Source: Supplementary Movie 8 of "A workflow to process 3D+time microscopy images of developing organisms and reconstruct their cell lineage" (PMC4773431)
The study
The authors build software that finds nuclei in 3D time-lapse images of live embryos (zebrafish, ascidian, sea urchin), links them over time into a cell lineage, and lets users check the tracking over the raw images in a viewer, Mov-IT.

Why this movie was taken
It shows selected validated cell clones over the raw data. The caption does not name the species; the notochord label, nuclear signal and timing fit the ascidian Phallusia mammillata (specimen not stated), injected with H2B-eGFP mRNA to mark nuclei. Single panel. Grey: nuclear channel, one optical slice (two-photon microscopy), re-adjusted over time to follow the yellow-dotted cell, which is kept at a fixed position in the view. Coloured dots: centres of selected cells, including eight progenitors of the primary notochord; colour is passed along the tracking to descendants. Other dotted cells may lie outside the displayed slice. The meaning of each colour is not given. Clock in hours post fertilization, 5.05 to 8.30; frames about 3 min apart. No scale bar.

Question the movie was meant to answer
Where do the selected cells and their descendants go over time, and do the dots follow them correctly?

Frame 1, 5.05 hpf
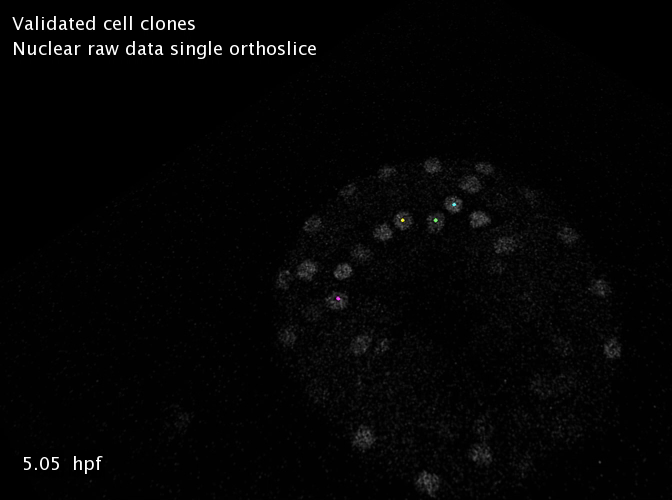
This is probably a *Phallusia* embryo around the start of gastrulation, built from few cells with a nearly invariant lineage. H2B-eGFP binds chromatin, so each spot is a nucleus, while cell outlines and yolky cytoplasm stay unlabelled. In ascidians, FGF signalling specifies the primary notochord and switches on *Brachyury*. By about the 110-cell stage there are eight progenitors, whose two further rounds of division give 32 of the larva's 40 notochord cells. These cells normally move inside during gastrulation, then intercalate into a single-file rod that stiffens the tail. The tracking asks where each progenitor's descendants go and whether the lineage follows them faithfully.

The embryo is still rounded, with no tail. Most nuclei in this slice are round and diffuse, as in interphase, and no mitotic figure is clear. Peripheral nuclei trace an outer layer, probably ectoderm, while a second arc lies deeper on one side. All four marked nuclei in view belong to that arc: three sit close together around the reference cell and one lies farther along, so at least these cells are not yet in a rod. The nucleus-free centre could be large cells cut away from their nuclei or an invaginating cavity; without membranes, this slice cannot separate these.

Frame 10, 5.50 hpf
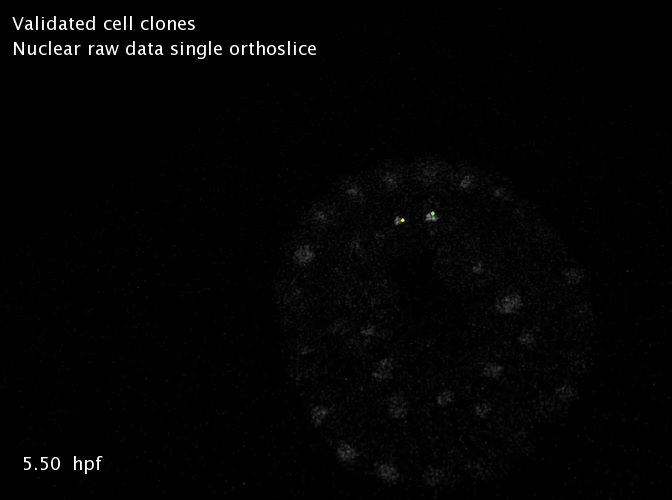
The notochord progenitors have entered mitosis, probably the first of the two divisions that take the eight to 32. For most of these 27 minutes they stayed in interphase with round, diffuse nuclei. From about 5.45 hpf, chromatin in several cells of the arc condensed into small, irregular clumps, and the reference cell and its neighbour are now compact and bright, because the same H2B-eGFP is packed into less volume. Entry was not perfectly synchronous: at 5.45 another marked progenitor on the opposite flank was still round. No sister chromatin masses are visible, so division itself is not yet shown.

Before this, the labels lined up along the arc in mirror order around the two yellow-dotted cells. Each colour therefore probably marks a left-right pair, with the midline between those two. The arc kept its curvature with little rearrangement. The other progenitors' absence from the current view reflects the slice, not cell loss.

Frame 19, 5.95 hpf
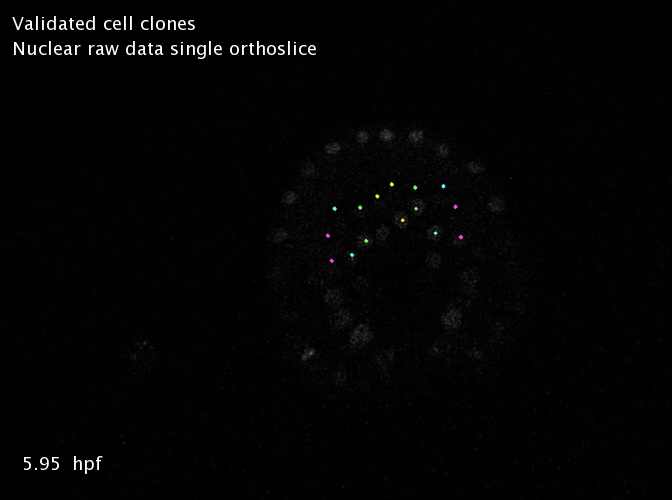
The notochord progenitors have finished their division, taking the clone from eight towards 16 cells. Sisters appear within about three minutes of the condensed state at 5.50 hpf: by 5.55 hpf three yellow-dotted cells are visible where there had been two, and two green dots nearly coincide over one compact clump, so those sisters probably parted in depth. Daughter nuclei then rounded up and their H2B-eGFP signal became diffuse again, as expected when chromatin decondenses into interphase.

Fifteen descendants are now marked in view. The sixteenth is probably the unmarked nucleus beside the reference cell, where a yellow dot sat at 5.85 hpf; its centre probably lies just behind the slice, which seems to hide dots beyond it.

The daughters separated progressively, turning the single arc into two nested rows around the nucleus-free centre; the outermost, magenta clones instead spread along the flanks. Inner-row dots mostly sit on nuclei, outer-row dots do not, so the outer row probably lies on the near side of the slice. Left-right colour order persists, so neighbouring clones have not yet visibly intermingled: there are more cells, but no rod. The embryo's smaller profile may simply reflect the shifting slice.

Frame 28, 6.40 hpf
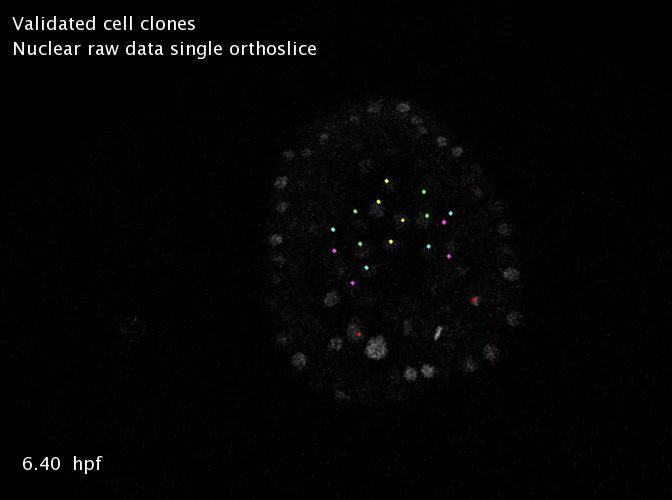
The notochord clone begins to draw in and rearrange, with no new division among its cells: all 16 descendants are now marked. Until about 6.15 hpf they kept their two-row arc. Then the four yellow-dotted cells, formerly a left-right block, shifted into a staggered column, alternating from side to side. The clone is about a tenth narrower than at 5.95 hpf and somewhat longer in view, while the embryo's width is unchanged. In *Ciona*, mediolateral intercalation by biased protrusions starts soon after the final division (PMC4892338), which these cells have not yet made, so this is either an earlier rearrangement or partly the two rows shifting in view as the embryo turns. On one flank the magenta-dotted cells moved medial to a cyan neighbour. Because dots at different depths overlap in view, this probably reflects the plate's edge folding rather than cells exchanging places.

The missing yellow dot returned beside the reference cell, supporting the earlier identification of the unmarked nucleus as the sixteenth. The embryo's profile is longer and tapered, though the moving slice may contribute. Away from the clone, an unmarked cell's chromatin condensed by 6.35 hpf and now forms a bar, a metaphase plate seen edge-on, so lineages cycle out of phase. Two red-dotted cells also appear, of unstated identity.

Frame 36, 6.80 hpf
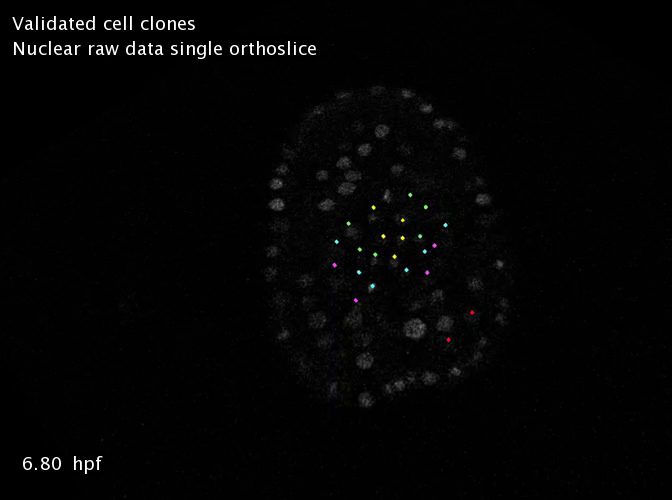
The notochord clone has entered its second division round, from 16 cells towards 32, while still rearranging. By 6.55 hpf chromatin had condensed in the reference cell and in a cyan-dotted cell of the row bordering the nucleus-free centre. The reference cell's chromatin formed a short bar, a metaphase plate, and by 6.60 hpf two compact yellow-dotted sisters lay obliquely apart, so it divided within about three minutes. By 6.65 hpf there were 19 marked descendants, including extra green and cyan cells on that flank. Their counterparts on the opposite flank condensed at about 6.75 hpf, and 21 descendants are marked by 6.80 hpf; at least one more nucleus has no visible dot, so 21 is a minimum. All magenta cells and most outer-row cells remain undivided, but at 6.80 hpf an unmarked bar lies where the foremost yellow cell was, so that outer-row cell is probably in metaphase. Timing thus varies by row and by side.

Several new daughters lie towards the midline, filling the arc into a compact plate. The clone is barely narrower, so cell addition is clearer than convergence here. Some rearrangement may continue, but there is no single-file rod.

The unmarked metaphase cell apparently entered anaphase: by 6.45 hpf two compact masses flanked the bar's former position, separated across its long axis.

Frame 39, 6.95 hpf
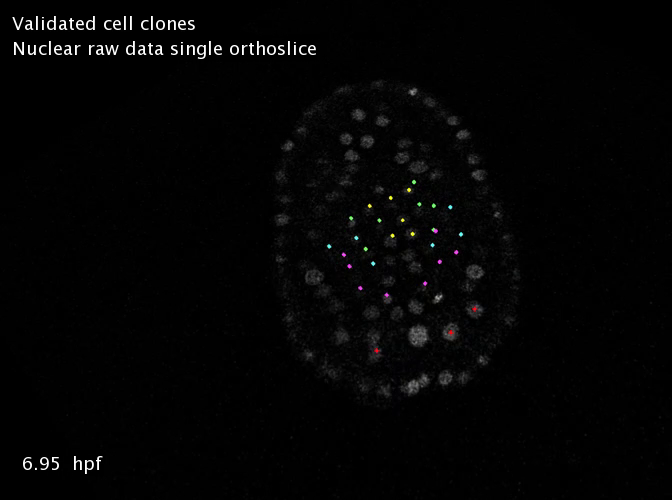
The notochord clone is completing its second division round, as the outer-row and magenta-dotted cells that lagged now divide. Magenta cells rise from four to six by 6.85 hpf and to eight by 6.95 hpf. One new dot sits on compact chromatin at 6.90 hpf, as expected of a daughter just out of anaphase. On one flank, two small dense masses lie side by side at 6.90 hpf, near where two green-dotted cells are marked at 6.95 hpf, so these are probably sister chromatin sets.

Only 27 descendants are marked now, but some dots vanished as others appeared. Yellow peaked at eight and fell to six, while unmarked small round nuclei remain near the midline, so those cells are probably still there with their centres just behind the slice, which would hide their dots. Following each flank, the clone plausibly reaches its final 32.

The clone has become a broader arch, about a sixth wider than at 6.80 hpf, so division is still outpacing any narrowing. A third red-dotted cell appears; two red dots mark large interphase nuclei outside the clone.

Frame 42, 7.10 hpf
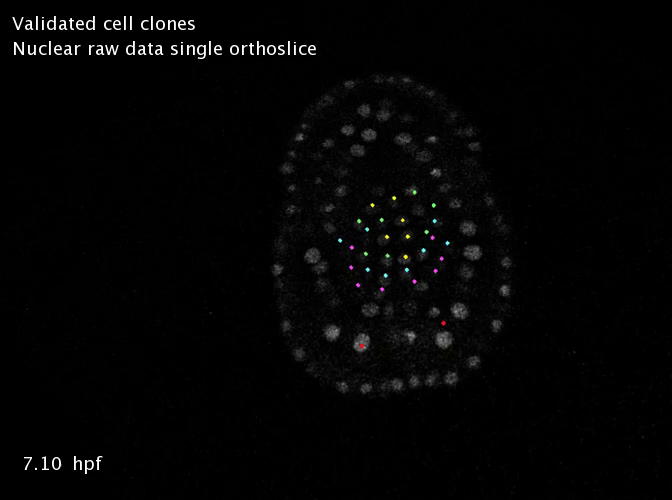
The notochord clone has begun to narrow now that its second division round is essentially over. The arch loses roughly a fifth of its width over nine minutes while the embryo's outline stays about as wide, so the outermost cyan- and magenta-dotted cells really are nearer the midline, unless the embryo tilted. The clone has not lengthened in this view. This is therefore convergence without visible extension, probably intercalation combined with the plate's edges folding inward; in *Ciona*, neighbour exchange likewise starts soon after the final division (PMC4892338), and invagination accompanies it (PMC2966392). Unlabelled membranes leave the two unseparated here.

Marked descendants dip to 22 at 7.00 hpf, then return to 29. Yellow, green and cyan dots appear together along the midline, some on round interphase nuclei, where unmarked nuclei lay at 6.95 hpf. A whole patch of dots going and returning together fits a slice that briefly moved in front of them, rather than cells being lost or added. Magenta holds at eight and cyan reaches eight, fitting a final 32. Left-right colour order persists, with several staggered columns rather than a rod.

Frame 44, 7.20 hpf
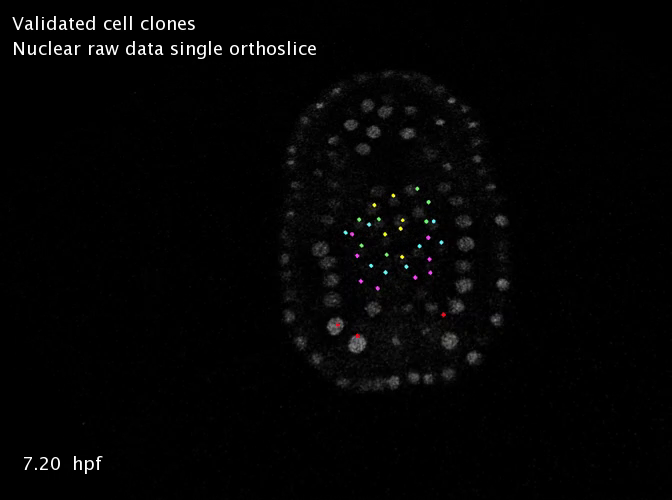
The notochord clone keeps converging on the midline without adding cells: the same 29 descendants are marked, and those visible in the slice have diffuse, interphase nuclei. Its width falls by about a tenth over six minutes, mostly in the first three, while its length barely changes, so it is now slightly longer than wide. Extension remains unproven.

The magenta- and cyan-dotted edge cells move medially on both flanks, and inside the clone a yellow cell shifts until it nearly overlaps the reference cell in this view. Intercalation could do this, but so could cells stacking in depth as the edges fold inward.

The neighbouring tissue moves in too. Large nuclei flanking the clone, probably tail-muscle precursors given their position, lie nearly a tenth closer together across the midline and form clearer columns, though slice shift may reveal some of these nuclei. The embryo's outline narrows less, so narrowing may involve the whole axial region rather than notochord alone.

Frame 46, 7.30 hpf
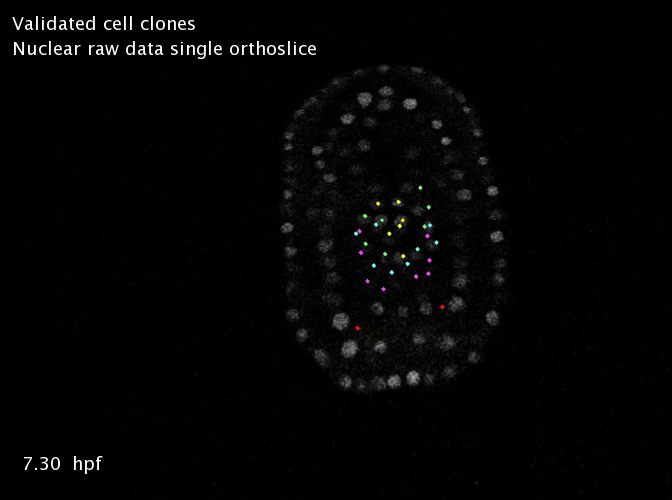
The notochord clone is still narrowing on the midline without dividing. The same 29 descendants are marked, and those whose nuclei lie in the slice have round, interphase chromatin. Its width falls by about a sixth in six minutes, mostly in the first three, while its length holds. Convergence without measurable extension suggests that cells are also piling up in depth. At the edges, cyan cells close in on magenta or green neighbours until their dots nearly overlap, which fits the flanks folding inward, though intercalation could contribute.

The large flanking nuclei, probably muscle precursors, come together only slightly, so the gap between them and the clone widens, especially on one side. This favours movement within the notochord clone over the whole-axis narrowing I suggested earlier, although the slice has shifted.

One red-dotted cell lost its mark, but a large undivided nucleus remains there; its centre probably passed just behind the slice, so nothing points to cell death.

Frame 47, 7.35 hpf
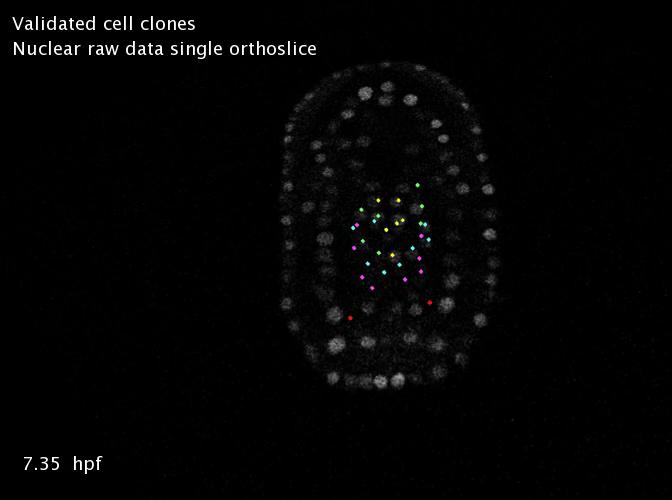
The notochord clone is still converging on the midline, but more slowly. No cells divide: the same 29 descendants are marked, and those with nuclei in the slice keep diffuse, interphase chromatin. Matching left and right edge cells are only about 5% closer together, and left-right colour order holds.

The whole axis has also swung a few degrees. The posterior clone and the tissue behind it shift together toward one side, while one flank moves anteriorly, mostly as a block. That is probably the embryo turning in view rather than tail bending. Allowing for this, some cells are a few percent farther apart along the axis, but other pairs are not, so extension remains only a hint.

The large flanking nuclei approach each other by almost as much, and the two red-dotted cells by slightly more. The strong clone-specific narrowing of the previous interval therefore did not continue; here, neighbouring tissue is probably converging too, though a small tilt of the slice could contribute.

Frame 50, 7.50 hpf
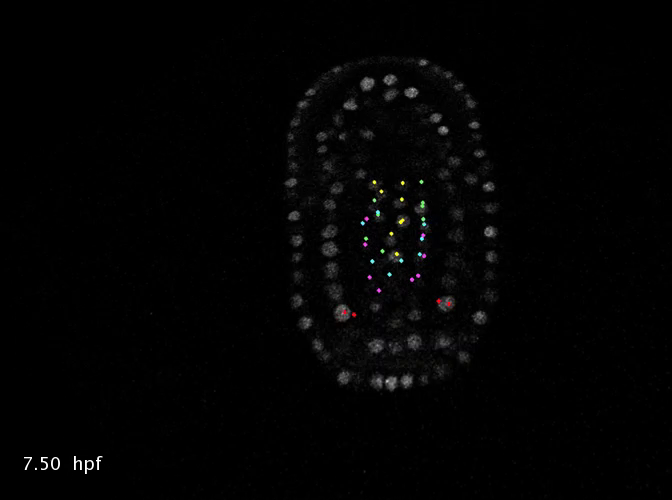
The notochord clone is now lengthening as it narrows, the first steady sign of convergent extension. Over nine minutes its width falls by about a fifth. Its foremost green- and rearmost magenta-dotted cells move apart by about 5%, while the embryo's outline lengthens only about 2%. Some tilt could add to this. The flanking nuclei come together much less, so the narrowing is again mainly within the clone.

One flank moves medially; on the other, nine cells of three colours line up in an almost straight file. That fits the plate's edge turning down into a side wall seen edge-on, with cells overlapping in depth, while intercalation probably drives the lengthening. There is still no single-file rod.

All 32 descendants are marked by 7.40 hpf. Two yellow and one green dot appear with no mitotic figures in view, so these cells already existed and their centres had probably been hidden behind the slice. The red-dotted cells now form a pair on each side; the large nuclei there remain single and undivided, so marks coming back into view are likelier than new divisions.

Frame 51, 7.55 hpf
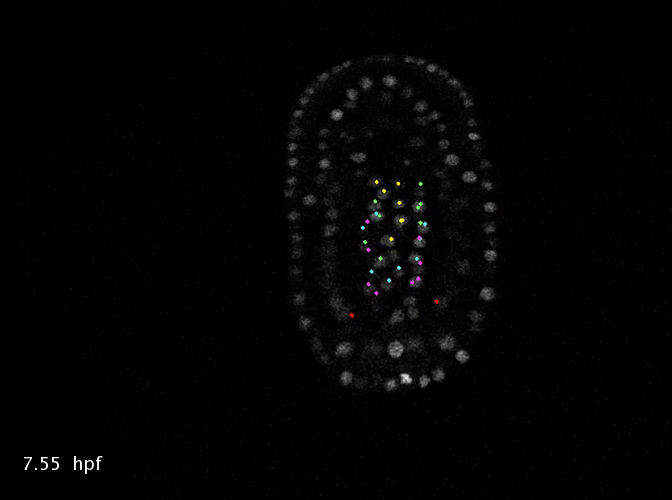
The notochord clone keeps rearranging without dividing, and its sides now look stacked in depth. Along one flank, single round interphase nuclei carry two closely spaced dots (green with green, cyan with magenta, magenta with magenta), so the partner cell probably lies on the near side of this slice. That supports the earlier idea of a turned-down side wall.

Mid-posterior cells on both flanks slide backward from the reference cell, while the clone's ends move less and its total length grows only about 3%. This is stretching within the clone rather than uniform elongation. Intercalation could cause it, though tilt may contribute. Narrowing is uneven: some magenta edge pairs close by about a tenth, while the widest cyan pair does not.

Thirty-one descendants are marked; an unmarked nucleus persists near the missing yellow cell's last position, so that cell's centre probably lies just behind the slice. Two red marks also disappear as their large flanking nuclei fade from the slice, which has the same likely explanation.

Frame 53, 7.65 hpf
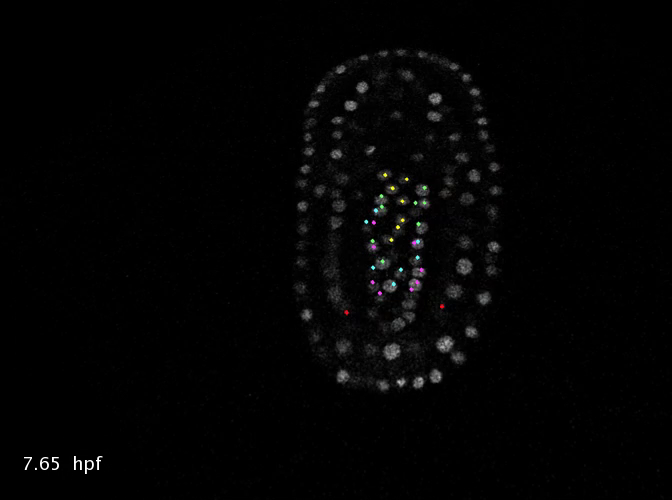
The notochord clone continues convergent extension, and cells that had overlapped in depth now begin to separate within the plane. The foremost yellow and rearmost magenta cells move about 6% apart while the embryo's outline lengthens under 2%; mid-clone magenta cells on opposite flanks close by about a fifth. Most of this happens in the first three minutes. The front narrows little.

The reference cell and the yellow cell overlapping it separate mainly along the axis, by about half a nuclear diameter. On one flank, two almost superimposed green cells also separate, one shifting medially. Both fit stacked cells wedging between neighbours, probably by intercalation, although the embryo's slight turn and possible tilt could contribute. Several columns remain, with no visible mitosis in the clone.

The two red-dotted cells move about a tenth farther apart, so neighbouring tissue is not uniformly converging. Ahead of the clone, an unmarked cell's chromatin becomes compact and then a short bar, probably entering mitosis.

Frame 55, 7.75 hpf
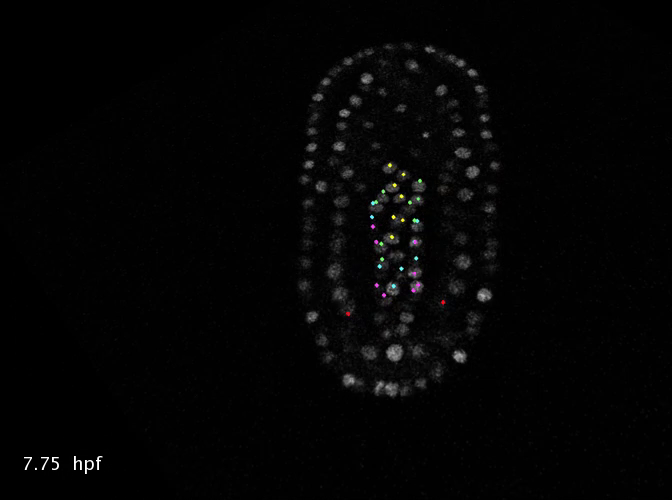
The notochord clone keeps converging and extending. In six minutes it narrows by nearly a fifth at front, middle and rear, while its foremost yellow and rearmost magenta cells move about 9% farther apart. The embryo's outline lengthens by under 4%, and the large flanking nuclei and red-dotted cells hold their spacing. The narrowing is thus specific to the clone, though tilt may inflate the lengthening.

Most lengthening is at the front, where yellow cells advance and the leading two close on the midline, tapering the clone. The yellow cell behind the reference cell slides forward to lie beside it, so I was too quick to read their earlier separation as wedging. On one flank, a cyan dot disappears beside a magenta one just as another reappears beside a green one farther forward. These are two different cells: both cyan dots were already present at these levels by 7.50 hpf, and the nuclei stay in place. This flank therefore shows no neighbour exchange.

Thirty descendants are marked, though not the same 30, with no mitosis visible among them. Several columns remain.

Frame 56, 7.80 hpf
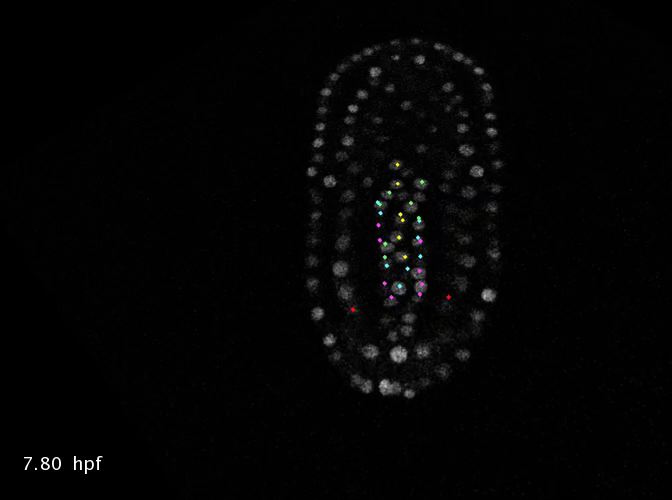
The notochord clone is still narrowing, but modestly, while cells inside it keep shifting past one another. Most matching left and right cells come about 5–10% closer, though one mid-clone magenta pair does not, and the clone lengthens only about 2%, no more than the embryo. Extension has therefore slowed over these three minutes, and the large flanking nuclei hold their spacing.

The reference cell slides sideways relative to the rest of the clone by about half a nuclear diameter, ending almost over its yellow neighbour at a slightly different axial level. This probably reflects midline cells sliding past each other in depth as they intercalate, though a small tilt could contribute.

Two yellow marks and one green disappear while round interphase nuclei remain in their places, and the missing eighth yellow mark returns on a previously unmarked nucleus; these cells' centres probably crossed just behind or in front of the slice. The rear cyan dot on one flank reappears beside its magenta partner, confirming that it had been hidden rather than moved. Twenty-nine descendants are marked now.

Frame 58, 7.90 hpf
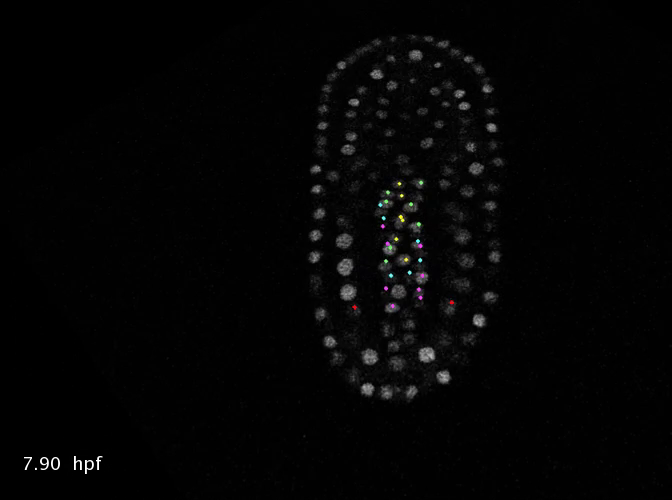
The notochord clone is still converging and extending, with the two now slightly out of step. In the first three minutes the rear half stretches: posterior cells slide backward from the reference cell while the front holds its place. Overall the foremost tracked cells and rearmost magenta cells end about 2–8% farther apart, less on one flank, while the embryo's outline barely lengthens. Small unmarked midline nuclei behind the clone shift back too, so the posterior axis is probably stretching with it. Some may be secondary notochord cells, the separate lineage that forms the notochord's posterior end in *Ciona* (PMC5006582).

Narrowing comes mainly in the next three minutes. On one flank a green and a magenta cell move medially, and the magenta ends almost over a green neighbour. That fits intercalation with stacking in depth, but large nuclei brighten on that side only, so slight tilt may contribute. Yellow cells form a rough midline column between the flanks, not a rod.

All 32 descendants, eight per colour, are marked at 7.85 hpf. Five marks then vanish. The two foremost yellow nuclei dim as the slice leaves them, nuclei persist at most other sites, and no mitosis is visible in the clone, so these cells probably now lie behind the slice.

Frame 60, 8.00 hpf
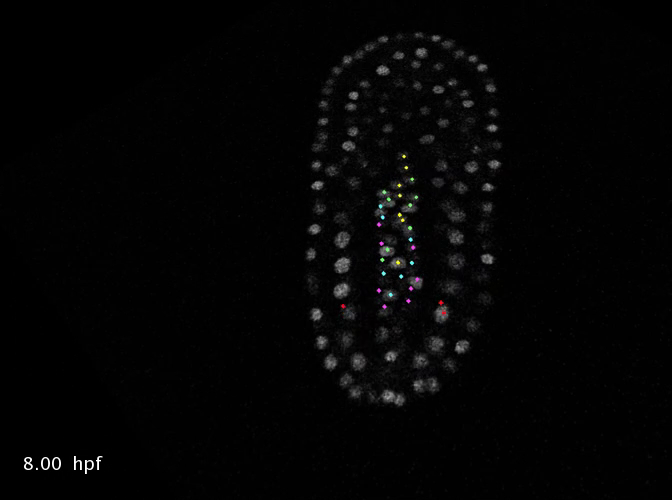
The notochord clone keeps narrowing, but it does not measurably lengthen over these six minutes. Edge cells at the front and middle mostly come about 10–15% closer, largely after 7.95 hpf, while some mid-rear magenta pairs barely change. The foremost yellow cell tracked throughout and the rearmost magenta cell keep their spacing. The clone appears longer only because two yellow cells ahead of it come back into view. Without axial gain, intercalation is probably accompanied by stacking in depth.

Those two yellow cells lie one behind the other at the tip, the part closest to single file; farther back there are still several columns. Several clone nuclei are oval across the axis, consistent with mediolaterally elongated cells, though membranes are unseen.

The posterior embryo swings sideways and its midline nuclei leave the slice, indicating some turn or tilt. The flanking nuclei converge only slightly. A regained cyan mark lands on a previously unmarked nucleus, as expected if the slice had hidden it; 30 descendants are marked, with no mitosis visible among them.

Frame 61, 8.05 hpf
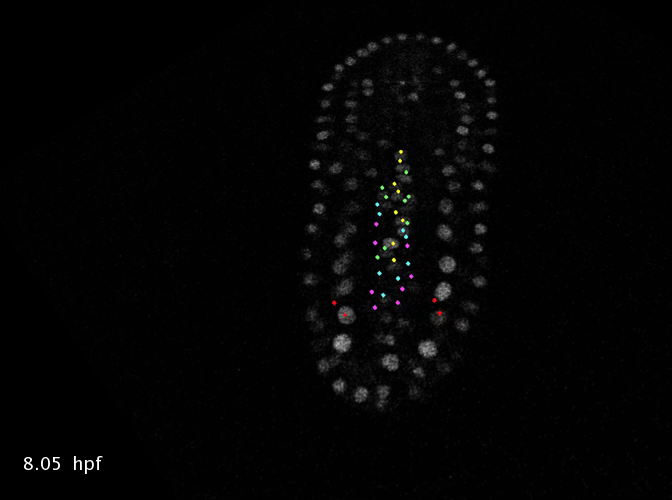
The front of the notochord clone is now converging and extending, while the middle and rear hold nearly steady. Matching front green cells come about 15% closer. The leading yellow and green cells advance so that the clone lengthens about 3%, without clear lengthening of the embryo's outline. Mid and rear pairs narrow by 5% at most, and the tracked red-dotted cells keep their spacing, so this is local rearrangement, although the slice has clearly shifted.

At the tip, several transversely oval interphase nuclei now lie almost one behind another, the best sign yet of cells stacking toward single file. Farther back, the reference cell moves about a third of a nuclear diameter away from its yellow neighbour, toward a flanking green cell. It is probably wedging between neighbours by intercalation.

All 32 descendants are marked again, with no mitosis visible among them. The regained yellow and cyan marks sit on round nuclei, so these cells had probably only been hidden as the slice shifted. A regained red mark likewise lies on a single large nucleus.

